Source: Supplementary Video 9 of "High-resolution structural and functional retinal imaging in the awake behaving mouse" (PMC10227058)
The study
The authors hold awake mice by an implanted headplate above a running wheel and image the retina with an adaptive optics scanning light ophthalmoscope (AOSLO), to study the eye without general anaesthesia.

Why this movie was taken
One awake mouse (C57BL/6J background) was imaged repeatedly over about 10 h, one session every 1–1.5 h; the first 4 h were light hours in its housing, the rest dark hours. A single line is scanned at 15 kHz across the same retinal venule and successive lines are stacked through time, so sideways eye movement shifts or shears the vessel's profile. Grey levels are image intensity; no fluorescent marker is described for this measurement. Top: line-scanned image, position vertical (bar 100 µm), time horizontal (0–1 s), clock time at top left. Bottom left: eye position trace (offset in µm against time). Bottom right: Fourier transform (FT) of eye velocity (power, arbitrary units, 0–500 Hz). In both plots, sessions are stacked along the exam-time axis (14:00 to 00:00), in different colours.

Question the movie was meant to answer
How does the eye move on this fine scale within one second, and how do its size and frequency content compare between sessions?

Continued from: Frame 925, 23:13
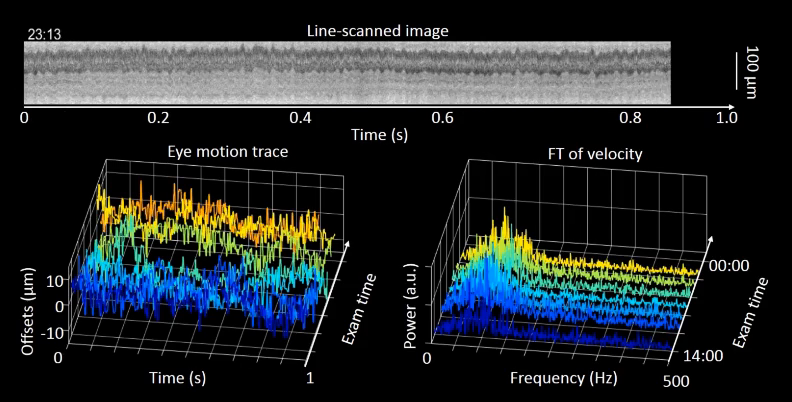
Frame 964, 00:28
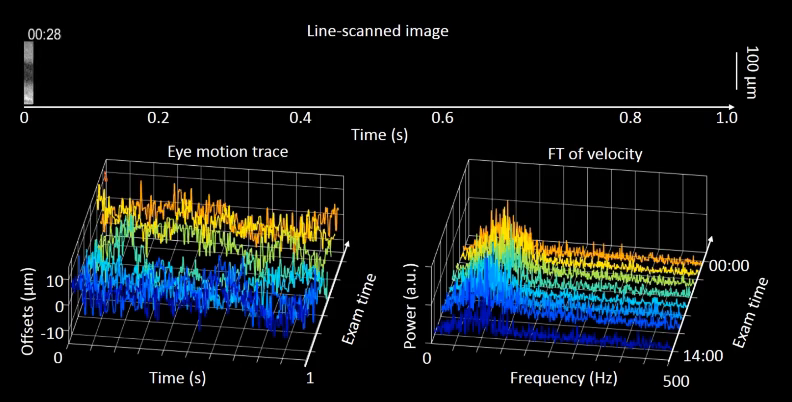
The eye keeps its roughly 100 Hz tremor even in a calm late second. The 23:13 second ends with the shallow sag fully recovered, and its completed velocity spectrum again fills about 60–130 Hz, with a narrow peak near 100 Hz and a shoulder to about 150 Hz. Power is similar to 22:13 despite fewer jolts, so those jolts probably contributed less to that shoulder than I suggested. Eight sessions over more than nine hours now share this band, so neither light phase nor slow wander appears to set it. Ongoing motor-unit firing fits, but a resonance of the globe or mount would be just as stable.

The 23:13 tail carries more scattered spikes than at 22:13, out to several hundred hertz. Abrupt jerks such as those near 0.17 and 0.81 s could spread power this way, as could small errors in following the venule.

At 00:28, probably in dark hours, the venule has only just entered view, too briefly to judge movement.

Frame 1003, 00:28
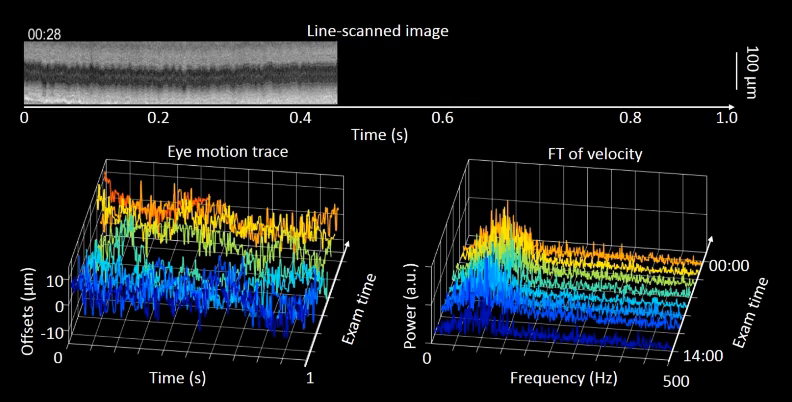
The eye makes one slow sag and recovery at 00:28 while its fine tremor continues. The venule sinks by roughly 10–15 µm, under half a degree, most of it within the first 0.1 s. It stays low until about 0.25 s, then climbs back gradually through 0.45 s. Bright streaks in the tissue alongside sink with it and leave the scan line, so the globe moved rather than the vessel. A drift this gradual fits a change in extraocular muscle tone or posture; a single dip cannot show a breathing or stepping rhythm.

Fine ripples, mostly 10–20 ms apart, ride throughout. The offset trace draws them smaller than in the preceding sessions, but the venule edges shake about as much as at 22:13 and 23:13, so a real drop in tremor is not established. A few sharper teeth appear at 0.03–0.05 s and near 0.23 s, where both venule edges dip together and return at once, as in a brief twitch or body jolt. No saccade appears. Probably deep in the dark hours, slow wander and tremor thus remain within the range seen earlier. The spectrum is still undrawn.

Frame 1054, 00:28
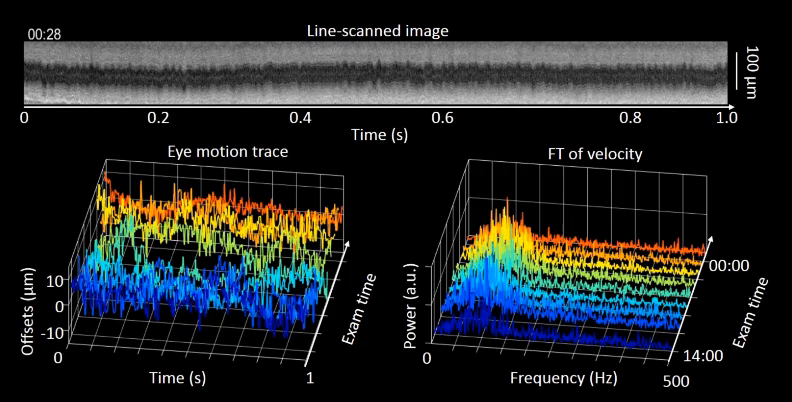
The eye completes its recovery by about 0.5 s at 00:28, then drifts slowly back by roughly 8 µm, trembling to the end of the second. A few sharper teeth pass between 0.50 and 0.58 s. No saccade and no second swing follow. The early sag was therefore probably an isolated adjustment of muscle tone or posture, rather than one cycle of breathing or stepping.

The completed velocity spectrum stays in the familiar band, with a peak visible near 110 Hz or slightly above, another near 80–90 Hz, and a low tail. Earlier spectra hide much of it, so its total power cannot be ranked.

Across nine sessions, tremor of several micrometres keeps a band around 60–130 Hz, while slow wander varies from about 10 to 20–25 µm without following light or dark hours. Two largely separate sources seem likely: variable tone or body movement for the wander, and active muscle drive or a resonance excited by it for the tremor. In another recording of this study, tremor and wander both nearly vanish under ketamine–xylazine anaesthesia and return later (Supplementary Video 10). Vibration of the instrument alone therefore cannot explain either. One second per session in one mouse cannot exclude a circadian effect.

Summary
The retina moves with the globe, which extraocular muscles hold under constant tone, so a venule's sideways shifts report eye motion along one line. In all nine one-second sessions, from 13:54 to 00:28, the awake eye trembled by several micrometres while slower motion varied.

It drifted roughly 15 µm at 13:54, and at 16:12 made one fast slide and two slow humps. It sagged gently by about 10 µm at 17:19, wandered slightly more with a brief jolt at 18:39, and made its largest swing, 20–25 µm, at 19:43. At 20:59 it rose, sagged and stepped back; at 22:13 it settled and then jolted; at 23:13 it dipped shallowly between isolated jerks; and at 00:28 it sagged once and recovered. No large saccade appeared.

Tremor continued whether or not gaze wandered, so two sources are likely: changing muscle tone or body movement for the wander, and active muscle drive, perhaps with mechanical resonance, for the tremor. The movie shows the motion but not its drivers.

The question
Partly answered. Within one second the eye combines tremor of several micrometres, with ripples mostly 10–20 ms apart, with slow wander ranging from about 10 µm (17:19, 22:13, 23:13) to 20–25 µm (19:43), all under one degree. Velocity power concentrates at about 60–130 Hz in every session, broadening to 40–150 Hz at 20:59, then falls to a low tail by 500 Hz. (Times here assume an even axis; the printed 0.8 s mark is misplaced.)

The 17:19 and 19:43 frames show contrasting motion, and the 00:28 frame shows all nine spectra. Frequency content is well supported. Size ranking is weaker: the 13:54 spectrum is drawn lowest although the venule shakes about as much then as in other sessions, stacked traces overlap, and the first 0.16 s at 16:12 repeats two short stretches of data. One second per session in one mouse, along one axis, cannot establish a light–dark effect.

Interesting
1. The tremor band barely moves over ten hours, with several peaks near 100 Hz. In another recording of the same study, fine and slow motion nearly vanish under ketamine–xylazine and return later (Supplementary Video 10). Instrument vibration alone is therefore unlikely; muscle drive, or a globe or mount set ringing by an active animal, remains. Human tremor shares the band (PMC6750810) but is far smaller in angle. I am confident of the band but not of its source. Record extraocular muscle activity and headplate acceleration together, then silence those muscles alone.

2. Coarse jerks come in short runs at 20:59 and 22:13, and singly at 18:39 and 23:13; 20:59 also has a spectral peak near 40–45 Hz. They may be surges of muscle drive, or steps or jolts shaking the globe. The repeating teeth that open 16:12 are not evidence, because the same 32 ms of data appears three times. I am fairly sure of the jerks but unsure of the cause. Record wheel motion, breathing and muscle activity alongside much longer scans.

3. A row of spots beside the venule at 20:59 fades during the sag and returns with the step back; similar spots flicker at 16:12. Movement across the scan line probably hides them, so some motion is unmeasured; interrupted capillary flow is less likely. I am moderately sure. Fast two-dimensional imaging with labelled blood plasma would distinguish these.

